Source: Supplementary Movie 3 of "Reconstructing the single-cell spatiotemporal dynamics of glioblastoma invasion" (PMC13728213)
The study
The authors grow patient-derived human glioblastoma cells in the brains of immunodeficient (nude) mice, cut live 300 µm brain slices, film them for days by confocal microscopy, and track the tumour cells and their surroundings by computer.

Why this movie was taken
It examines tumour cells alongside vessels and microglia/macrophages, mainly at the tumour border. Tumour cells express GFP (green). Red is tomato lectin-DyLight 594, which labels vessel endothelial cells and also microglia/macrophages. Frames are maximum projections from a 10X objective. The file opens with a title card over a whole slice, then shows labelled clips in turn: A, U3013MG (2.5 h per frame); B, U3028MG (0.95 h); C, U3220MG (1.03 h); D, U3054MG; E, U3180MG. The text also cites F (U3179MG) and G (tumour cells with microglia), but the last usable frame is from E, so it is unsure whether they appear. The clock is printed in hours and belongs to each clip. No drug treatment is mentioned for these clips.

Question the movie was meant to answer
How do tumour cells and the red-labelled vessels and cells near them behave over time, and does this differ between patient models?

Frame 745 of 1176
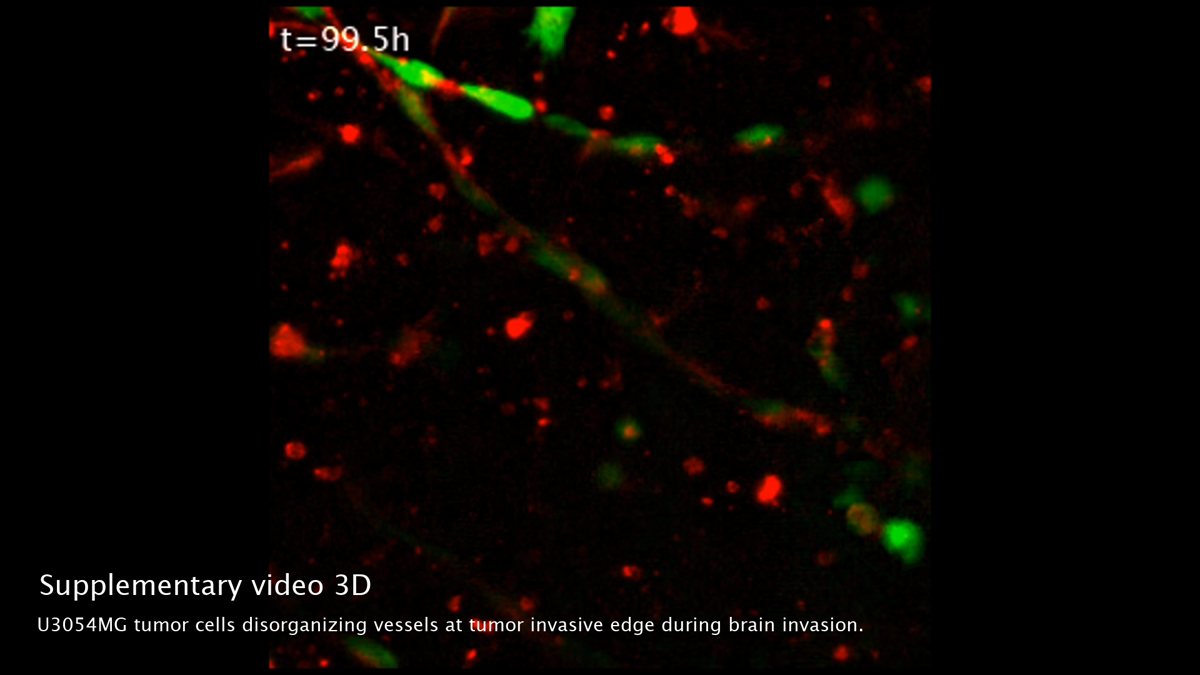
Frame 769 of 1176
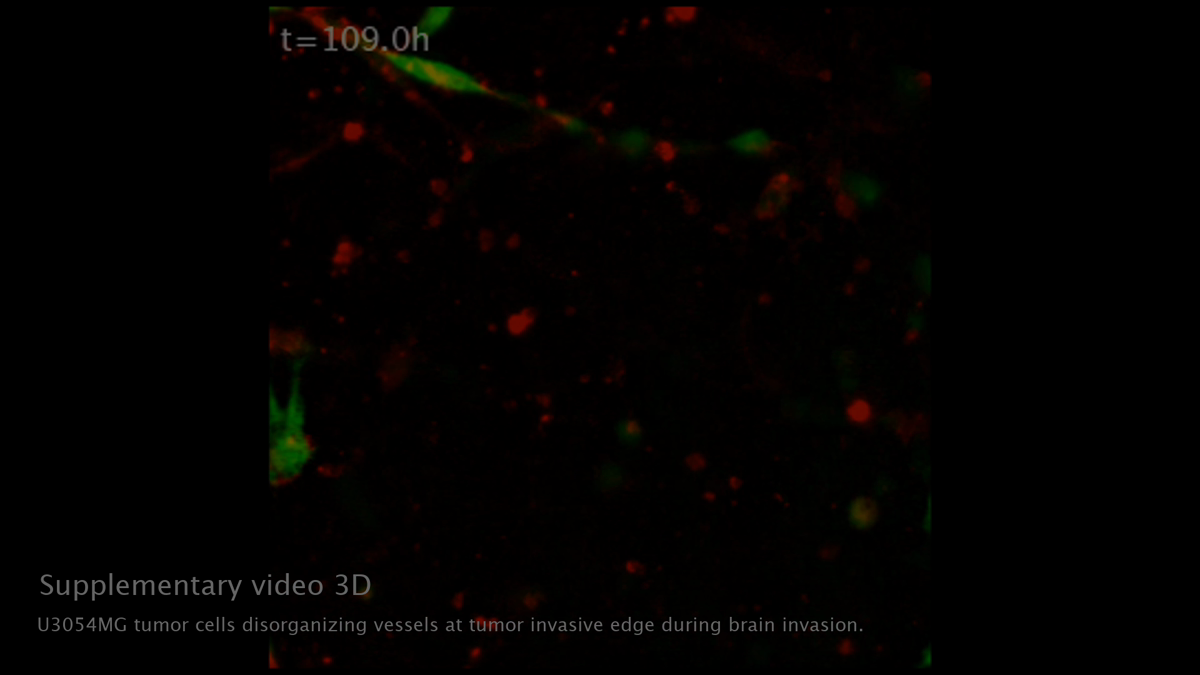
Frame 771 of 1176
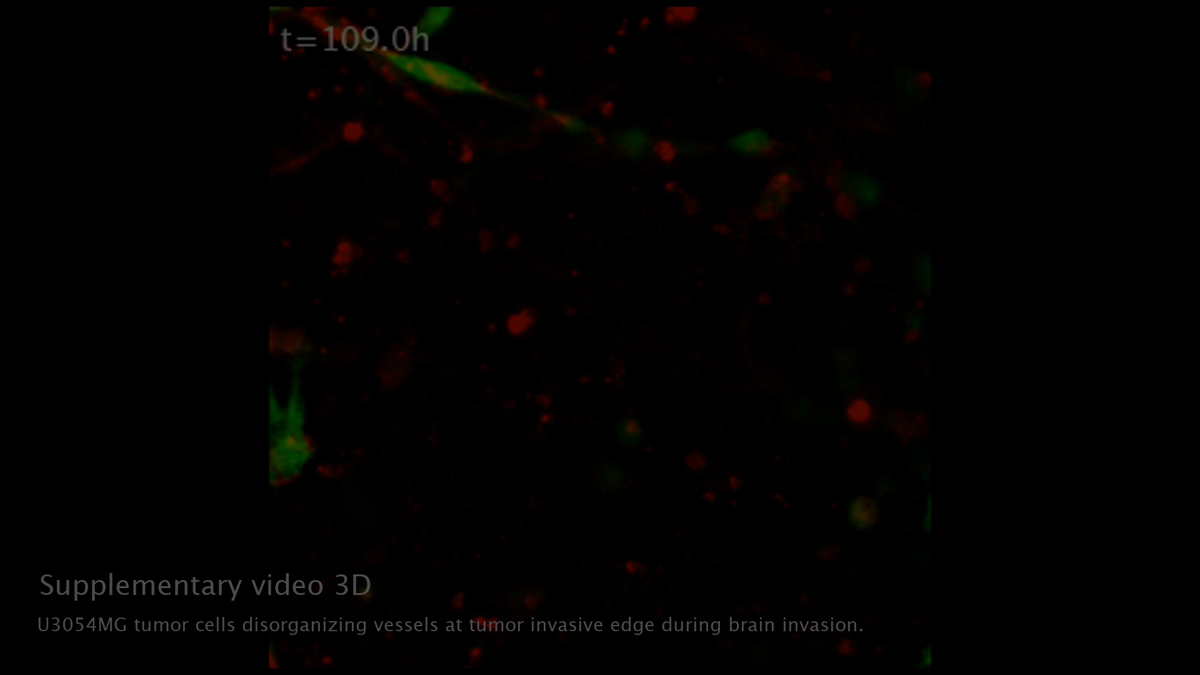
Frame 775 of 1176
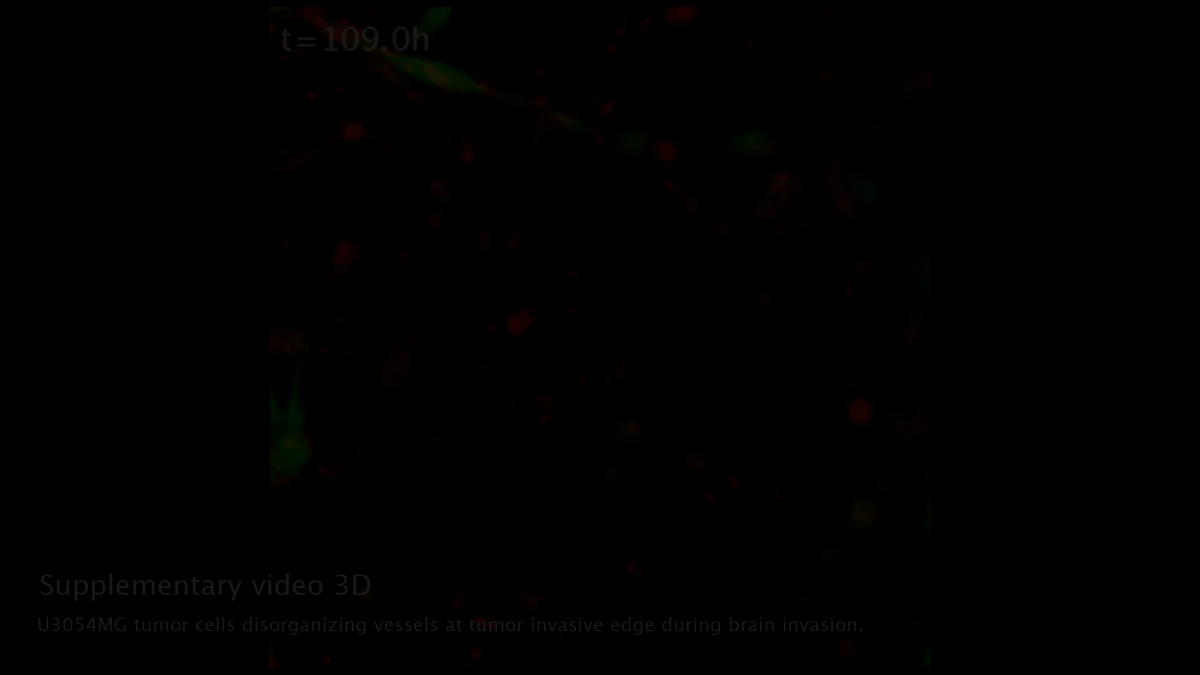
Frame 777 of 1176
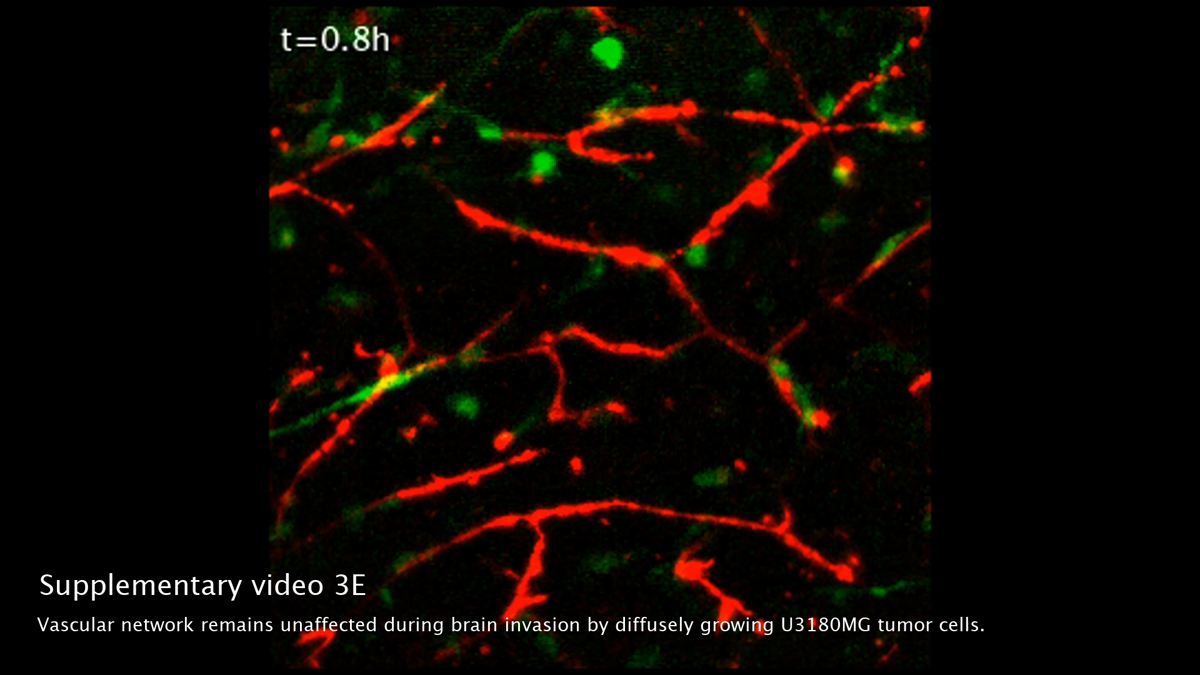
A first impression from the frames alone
A capillary fork is drawn sideways, straightened and then snaps with opposite recoil. Seen: the fork leaves a lectin-positive body that keeps its position, moving by several widths of that body. The trunk and one arm then form a nearly straight line after the other arm parts (83.7-85.3 h). The long stretch is gone one time point after 102.7 h, with the two stumps on opposite sides. Inference: the vessel carried tension and failed mechanically, rather than regressing in place like most U3013MG capillaries. Tumour cells lie along the moving arms, so they could pull directly or make pericytes contract. Other work describes glioblastoma cells dragging slice vessels. Rupture after sustained loading would be a further step, and the background caption says only 'disorganizing'.

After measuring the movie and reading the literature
A dragged brain capillary parts, ends move apart
In one glioblastoma slice, one capillary fork slid about 60 micrometres past stationary neighbouring bodies and became nearly straight, then parted within about one time step with its two pieces displaced in different directions, which suggests but does not prove that it was under tension.

What is missing comes first. Tension was not tested: there are no z-stacks, vessel cutting, contractility block, or tumour-free U3054MG field of equal length. All that follows concerns one vessel in one slice, and the full sequence was found in 0 of 4 other movies opened.

The displacement is real. After drift correction on nine stationary puncta, a lectin-positive body stays within about 1.4 px SD while the side-branch node beside it moves 105 px, about 62 µm, mostly between 30 and 85 h. The tumour lies on the side toward which it moves. The trunk and right arm become straighter, path over chord falling from 1.11-1.15 to 1.03, though the value returns to 1.08 at 92-96 h before 1.03-1.04, and the traced end point shifts.

Two partings follow. The descending arm has a lectin gap by 79-81 h, is spanned by a thin GFP strand to 83.7 h, and is gone at 85.3 h. The node moves only from 58 to 62 µm across that step, so no recoil is seen there. In the second, one segment is at background red at 102.7 h but still spanned by GFP; at 104.3 h the old path from mid-route outward is at background. The upper piece then hangs as a V from a side branch, and the distal node moves about 35 µm to the right by 105.9 h. Displacement of the pieces in different directions, seen in 1 of 2 partings, is the best evidence for tension.

A clean snap is not shown. In 2 of 2 partings, a GFP-bridged lectin gap came first. Yet red at the second gap site rose from 22 to 49 in the three preceding images, so slow weakening is not shown either. Elastic recoil cannot be told from active retraction at 1.58 h sampling. Tumour cells lie on the arms, but U3180MG cells coat vessels in clip E that, by overlay, hardly move; who pulls is untested.

Flattening also occurs in one U3013MG arch in clip A, without a snap. In another U3054MG field (4C, DMSO) no parting was recognised by eye.

The paper reports retraction toward the tumour in two other models and disintegration in this one. Supp. Fig. 9D shows this field but stops at 80.58 h. Caspani 2014 showed glioblastoma cells pulling slice vessels. What is left is one instance of straightening, parting and displaced pieces: a new case of known vessel dragging, worth a vessel-cutting test and a look at the z-stacks.

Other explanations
1) Tilt or sinking out of depth: about 0.15. Against: both pieces are seen at new positions in the next images and nearby puncta keep position (their brightness was not measured). Cannot be excluded from maximum projections.
2) Regression with loss of lectin, no tension: about 0.15. For: lectin gap before both separations. Against: does not explain 62 µm of drift or displaced pieces; no progressive fading measured at the second site.
3) Local tissue contraction, flattening or culture deterioration driving the drift: about 0.15 as sole cause. Against: not shared by puncta. For: puncta may lie at another depth; no matched tumour-free control.
4) Active retraction or traction on the pieces after separation instead of elastic recoil: about 0.35, overlapping with the best explanation; 1.58 h sampling cannot separate them.
5) Splice, registration jump or fade-out: excluded for 102.7-104.3 h.

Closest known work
PMC4102477 (Caspani 2014, opened), nearest. Same: human glioblastoma cells on mouse brain slices 'pull pre-existing blood vessels into the graft', turn straight segments up to about 60-70 µm into hairpins, and alter pericyte contraction. Left as new: straightening instead of bending, then parting with displaced pieces, in 1 vessel from a patient-derived xenograft slice. No rupture or recoil in the passages returned; the whole paper was not read.
PMC13728213 (source, opened): retraction and disruption, as above.
PMC4811501, PMC7012982, PMC9005970, PMC6818150, PMC5709745: openings only, not opened.

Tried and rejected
First registration had swapped coordinates (replaced by). Centreline tracing took wrong routes at 1.6-6.3, 15.8, 77-79 and after 104 h, and its end point jumped at about 90 h. Trunk crossing at y=300 was contaminated by other red structures. Fading of lectin before the second parting was proposed in my first version and is withdrawn: the profile does not show it. Recoil at the first parting was looked for in the node track and not found. 1E rejected as a repeat. Movies 5 and 6 too coarse. Eight open-paper title/abstract searches found no capillary rupture with recoil in glioma slices, which is weak evidence of absence.

